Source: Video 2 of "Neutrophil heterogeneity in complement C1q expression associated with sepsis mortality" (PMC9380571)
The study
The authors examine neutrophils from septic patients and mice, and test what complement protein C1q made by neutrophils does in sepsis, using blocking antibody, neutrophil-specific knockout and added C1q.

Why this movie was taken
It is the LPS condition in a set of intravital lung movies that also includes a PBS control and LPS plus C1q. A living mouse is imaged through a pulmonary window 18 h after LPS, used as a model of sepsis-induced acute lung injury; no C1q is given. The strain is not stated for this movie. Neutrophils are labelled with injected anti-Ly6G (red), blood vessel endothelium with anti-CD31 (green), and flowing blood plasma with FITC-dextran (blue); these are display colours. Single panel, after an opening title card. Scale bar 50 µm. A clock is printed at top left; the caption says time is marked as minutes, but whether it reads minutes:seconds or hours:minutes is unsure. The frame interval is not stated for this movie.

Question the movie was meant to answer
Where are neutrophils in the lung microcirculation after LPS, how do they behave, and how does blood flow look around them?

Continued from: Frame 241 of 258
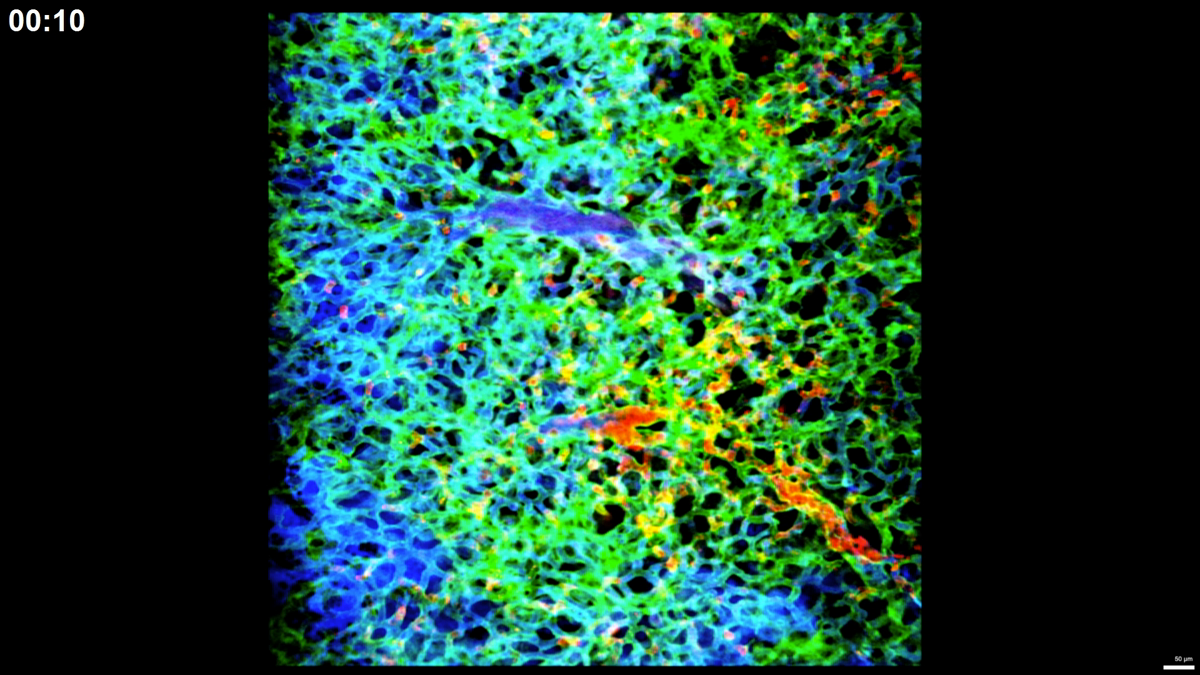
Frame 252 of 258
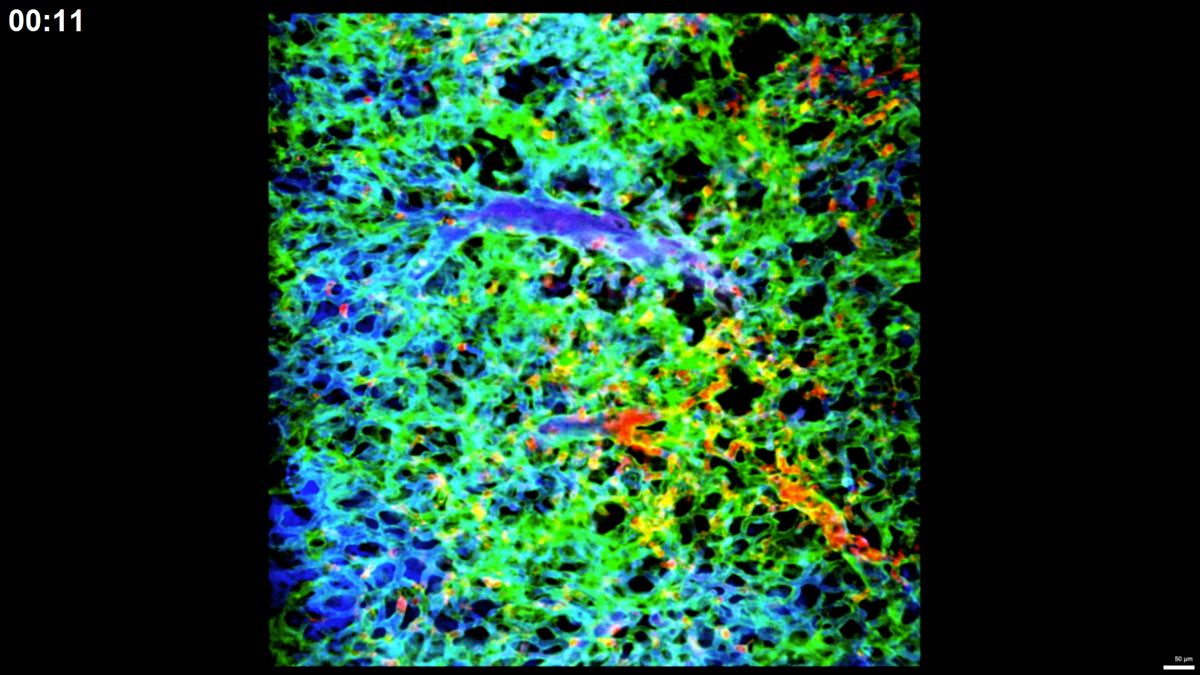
The neutrophil plug still occupies the fork at 00:11, and dextran again meets it at a cleaner border. Both prongs are filled, with the lower as clear as the upper, so the mixed tail and weak lower prong at 00:10 were probably a depth effect rather than loosening cells. The larger vessel regains its length and peripheral dextran recedes, as expected if the focal plane has moved back. That recession again gives no support for accumulating leak.

The second plug also remains: the third vessel is as full of Ly6G as at any earlier time, with almost no dextran, so its filling has not reversed.

Between the upper prong and the larger vessel's narrowing end, Ly6G signal now lines up into a more continuous track. This may be a connecting channel holding neutrophils that has come into focus, or newly arrived cells, but no cell can be followed along it.

Some single neutrophils in dextran-rich capillaries hold their positions, while those in the upper group rearrange. Neutrophils thus remain packed in two vessels with local mobility around them, but flow around these cells remains inferred.

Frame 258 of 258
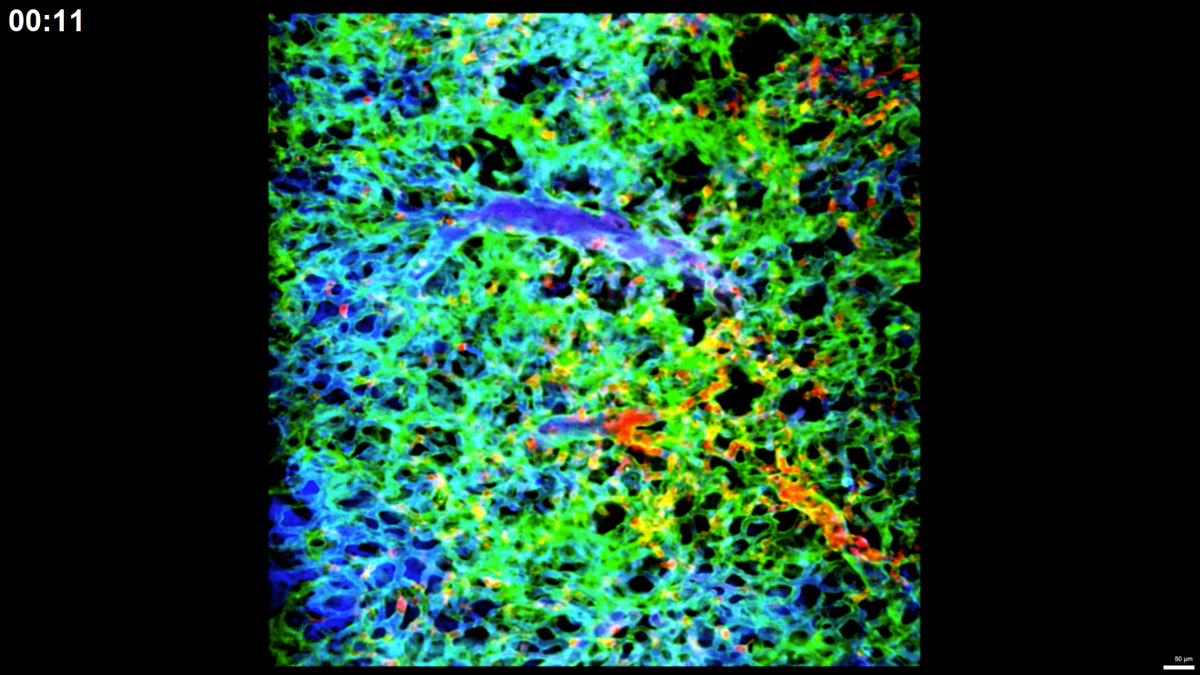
The lung shows no new behaviour in this last stretch. The clock stays at 00:11, and the neutrophil plugs, the dextran beside them and the single capillary neutrophils are all unchanged, so this is the final time point held on screen and adds no evidence for arrest.

Ly6G-positive material occupied the fork from 00:03 to 00:11, which means lasting adhesion or jamming if the clock counts minutes, but only a brief hold-up if it counts seconds. In the capillaries, persistence is more limited: about 60% of neutrophil spots recurred at the same place one step after the start, but only about a fifth of the first spots are still occupied at the end, while most of the surrounding air spaces and endothelial features are recognisable throughout. Most capillary neutrophils have therefore moved, left or been replaced.

Across the movie, the lung 18 h after LPS holds neutrophils in two ways: singly in narrow capillaries, some still filled with plasma, and as packed masses in two vessels too wide to trap one cell. The second probably needs adhesion between cells or to the wall. The companion PBS and C1q-treated lungs show less Ly6G signal and no vessel packed in this way, which fits an LPS effect eased by C1q, but single movies cannot establish either.

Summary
Lung capillaries are often narrower than a neutrophil, so cells must deform to pass. LPS is known to stiffen neutrophils and promote adhesion. Here, 18 h after LPS, Ly6G-labelled neutrophils are scattered singly through the CD31-lined capillary mesh and crowded in patches from the first view (00:00). Most stay in place over the first steps, but only about a fifth of the starting sites are still occupied at the end, so most capillary neutrophils move on or are replaced.

The main event is that two vessels about 40 µm wide fill with neutrophils. At 00:02 the smaller wide vessel is mostly dextran-filled with a few neutrophils. By 00:03 a dense Ly6G-positive mass over 100 µm long occupies it, too quickly for crawling to be likely. The mass shortens toward the fork by 00:04, lodges there through 00:06, and thins at its dextran-facing side by 00:08, leaving a compact core to 00:11. A third vessel, also carrying dextran at first, loads more gradually: Ly6G covers under a tenth of its lumen at 00:00, about half at 00:03 and about 70% from 00:07, while dextran nearly disappears. Blood may have delivered these cells, but flow direction was never seen. Recurrent shifts in focal depth explain some smaller changes, not this filling.

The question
The movie answers partly. Location is clear: neutrophils lie mainly within or against capillaries, with packed masses in two wider vessels (frames 145, 204, 258), although projection cannot exclude some outside. Behaviour is mixed: a few single cells persist throughout, most do not, and the masses remain. The caption marks time in minutes, and shifts of about a cell length per step fit crawling near 10 µm per minute in mouse lung (PMC11615809), so minutes are likelier than seconds and the masses probably last.

Flow is the weakest part. Dextran is displaced by the masses, which fits obstruction, but no moving plasma or red cells were resolved. In the companion movies, bright Ly6G covers about 1–2% of the vascular area with PBS or LPS plus C1q, against 6–8% here, and neither shows a packed vessel. With one movie each and unknown display settings, this supports but does not prove an LPS effect eased by C1q.

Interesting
1. Neutrophils pack two vessels several cells wide, so stiffening of single cells is an unlikely sole cause; adhesion between cells, platelets or NETs may hold them. The authors' own aggregate movie includes this field and two others. In other work, lung neutrophils form enlarging clusters in microvessels after E. coli challenge (PMC8089477). The masses are clear, their composition unknown. Platelet and DNA labels, with integrin blockade or DNase, would test this.

2. Neutrophils and dextran favour opposite sides of the bed, but patch by patch the inverse relation is weak and many dextran-poor patches hold almost no Ly6G. The PBS lung also dims toward one side, though less steeply. Retention may reduce local perfusion, or low flow may favour retention, but depth and illumination contribute. Fast line scans, labelled red cells and z-stacks, repeated after neutrophil depletion, could separate these.

3. A few single neutrophils persist in dextran-filled capillaries, so retention need not exclude plasma. They could be firmly adherent cells that let plasma past. Their positions are fairly sure, identity and flow are not. Sparse photoconversion would test whether the same cells stay, and a fresh dextran bolus whether plasma passes them.

